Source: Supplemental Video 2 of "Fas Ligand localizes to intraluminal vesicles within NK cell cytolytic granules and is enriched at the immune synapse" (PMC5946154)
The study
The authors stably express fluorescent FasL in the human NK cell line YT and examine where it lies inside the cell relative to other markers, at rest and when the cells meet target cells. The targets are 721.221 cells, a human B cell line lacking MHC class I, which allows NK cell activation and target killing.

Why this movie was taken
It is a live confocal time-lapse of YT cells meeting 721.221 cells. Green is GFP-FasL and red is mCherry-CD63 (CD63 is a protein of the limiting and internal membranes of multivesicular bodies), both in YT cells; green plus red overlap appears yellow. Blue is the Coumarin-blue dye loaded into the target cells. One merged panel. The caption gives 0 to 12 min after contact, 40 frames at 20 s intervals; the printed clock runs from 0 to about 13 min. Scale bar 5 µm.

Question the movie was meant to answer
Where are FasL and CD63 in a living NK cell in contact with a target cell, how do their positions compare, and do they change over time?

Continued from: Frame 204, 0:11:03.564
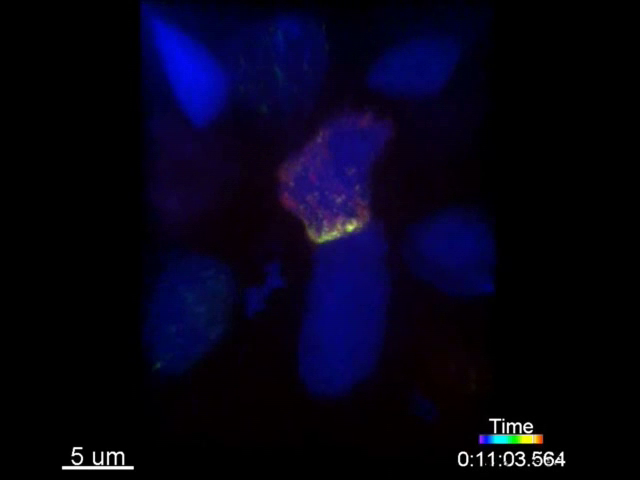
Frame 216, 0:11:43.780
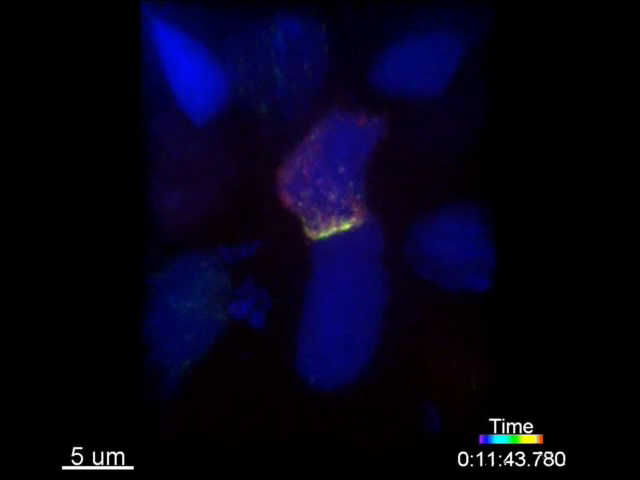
The NK cell keeps its lytic organelles docked and packs them against the synapse once more. At 11:23 the pool is about as thick as before, with lumps and short strands reaching back. By 11:43 it forms a thin, nearly continuous line, strands still running into the cytoplasm behind. Its target-facing side is relatively FasL-rich, with more CD63 in the strands behind. The same gradient has been present since the first time point, so it looks like a standing arrangement of organelles or membrane FasL rather than a new deposit, and fusion is not resolved. The line itself is still double-labelled, and mixed puncta remain behind it.

The contact moves about 0.3 µm toward the NK cell and the target follows. The NK cell's rear corner draws in by about half a micrometre, reversing its last extension, probably through cortical contraction. The target shows no blebbing or dye loss.

The neighbouring NK cell abruptly becomes angular by 11:43, its FasL still dispersed, and small dye-filled bodies now abut it. These may be its own protrusions, so my drifting-debris reading is less secure.

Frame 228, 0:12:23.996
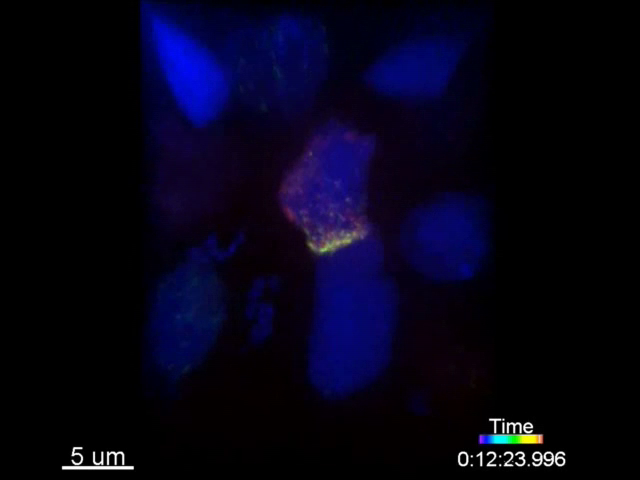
The NK cell moves toward its target while its docked lytic organelles loosen, then repack. By 12:03 the thin line has opened into a thick layer of short strands. By 12:23 it has narrowed again, with a relatively FasL-rich edge facing the target and mottled, CD63-richer material behind. The edge is harder to see in the loosened layer at 12:03, but the gradient in composition is still there, so it does not come and go with packing. Organelle layering or membrane FasL remain possible, and fusion is not resolved.

The contact advances about 1 µm in two similar steps, and the rear follows, its corner drawing in sideways mainly in the second. Actin-driven advance with rear contraction is probable, though the target could pull. The target's tip swings over 1 µm by 12:03; then a shoulder sharpens beyond a narrower collar at the contact, perhaps under tension. It remains dye-filled without blebbing.

The neighbouring NK cell loses its angular outline and the clustered small bodies separate from it, favouring debris, although a thin curved process remains attached.

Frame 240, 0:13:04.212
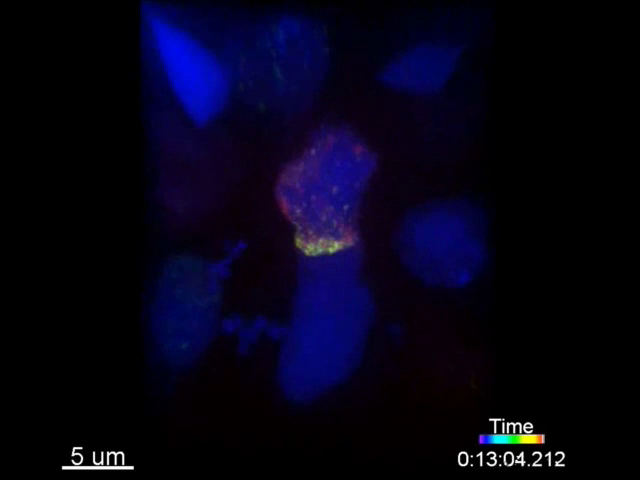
The NK cell ends the movie with its lytic organelles still docked, as the synapse levels and the pool loosens once more. By 12:44 the target's far end swings about 2 µm sideways, then slows. The contact shifts about 1 µm over both steps and tilts the same way, so the pool follows a pivoting adhesion. The NK cell's sharp rear corner rounds off, probably as a cortical protrusion retracts.

By 13:04 the pool is a thicker, double-labelled meshwork with small dim gaps, and a CD63-richer patch lies just behind one end. Its target-facing side stays slightly FasL-richer than its back, as from the start. The pool now holds about half of the cell's visible FasL and a third of its CD63, against about 70% and half at 3:00, and its summed FasL has fallen by over a third. Dispersal, release, and cytoplasm or focus changes could all contribute; fusion remains unresolved. Mixed puncta persist in the cytoplasm.

The target keeps its length while its collar narrows further, without blebbing or dye loss. Small dye-filled bodies reach its flank from outside, so they are not its blebs. In another NK system FasL killing was slow and often needed several contacts (PMC5216932), so the target's survival does not exclude signalling.

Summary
An NK cell directs its lytic organelles at one target by gathering them beneath the synapse, where fusion could expose FasL to Fas on the target. This cell had already polarised at 0:00, with a dense GFP-FasL and mCherry-CD63 cluster about 3 µm long at the contact. The pool still gained both markers modestly until about 2:20, lengthening to about 3.7 µm by 3:00 and forming an arch from 1:40 to 3:20.

It then shrank, with reversals: a thin band at 7:22, a line at 9:23, and brief loosening at 5:01, 10:23, 12:03 and 13:04. Its share of the cell's visible FasL fell from about 70% at 3:00 to about 50% at 13:04, and of CD63 from about 50% to a third. The pool stayed docked while the NK rear extended and retracted and the target pivoted, so it was probably tethered to the synaptic cortex or a docked centrosome. Mixed and CD63-richer puncta persisted behind it. The target lengthened but kept its dye without blebbing. Fusion, FasL exposure and killing were not seen.

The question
The movie answers the question partly. FasL and CD63 share one pool at the synapse from 0:00 to 13:04, and they change shape together (0:00, 3:00, 6:01, 9:23, 13:04). Their distributions are not identical: most FasL is in the pool early on, but only about half of CD63. CD63 is relatively stronger at the flanks and behind, and the target-facing side is slightly FasL-richer throughout.

The site is therefore stable, but the amount is not: it rises slightly, then declines. This supports shared or closely associated compartments, but single vesicles are not resolved and the early cluster is saturated. The movie misses recruitment and does not resolve fusion. It follows one conjugate; a neighbour with dispersed FasL has no clear CD63 signal, so it is only an informal resting comparison for FasL.

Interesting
The pool loses over a third of its summed FasL, and about 30% of its CD63, after 3:00. Bleaching is unlikely, because the cytoplasm and a stationary neighbour keep their FasL brightness. Organelles may fuse, disperse back or leave the plane; more NK cytoplasm also comes into view, which lowers the share. In the paper's other movie FasL at the contact falls by about two thirds, against a third deeper in the cell, as the actin probe there also fades. I am confident of the decline, not of its cause. Fast volumetric imaging with a pH-sensitive fusion reporter would test this.

The target lengthens from about 8 to 11 µm by 4:20, then holds that length, and acquires a narrow collar near the contact. NK traction may stretch it, or the target may be crawling; its visible area also grows, so stretching alone is not enough. The shape change is clear, its cause uncertain. Traction force microscopy and acute inhibition of myosin in either cell would separate these.

CD63-richer structures remain at the flanks and behind the pool throughout. They may be endosomes lacking FasL, or immature organelles that converge poorly; other work separates FasL-bearing light vesicles from dense perforin granules (PMC8733945). I am moderately confident that they differ in composition, since bleed-through and unequal brightness could bias the ratio. Super-resolution imaging with perforin, granzyme and early endosome markers, and photoactivation of flank organelles to follow their fate, could decide.

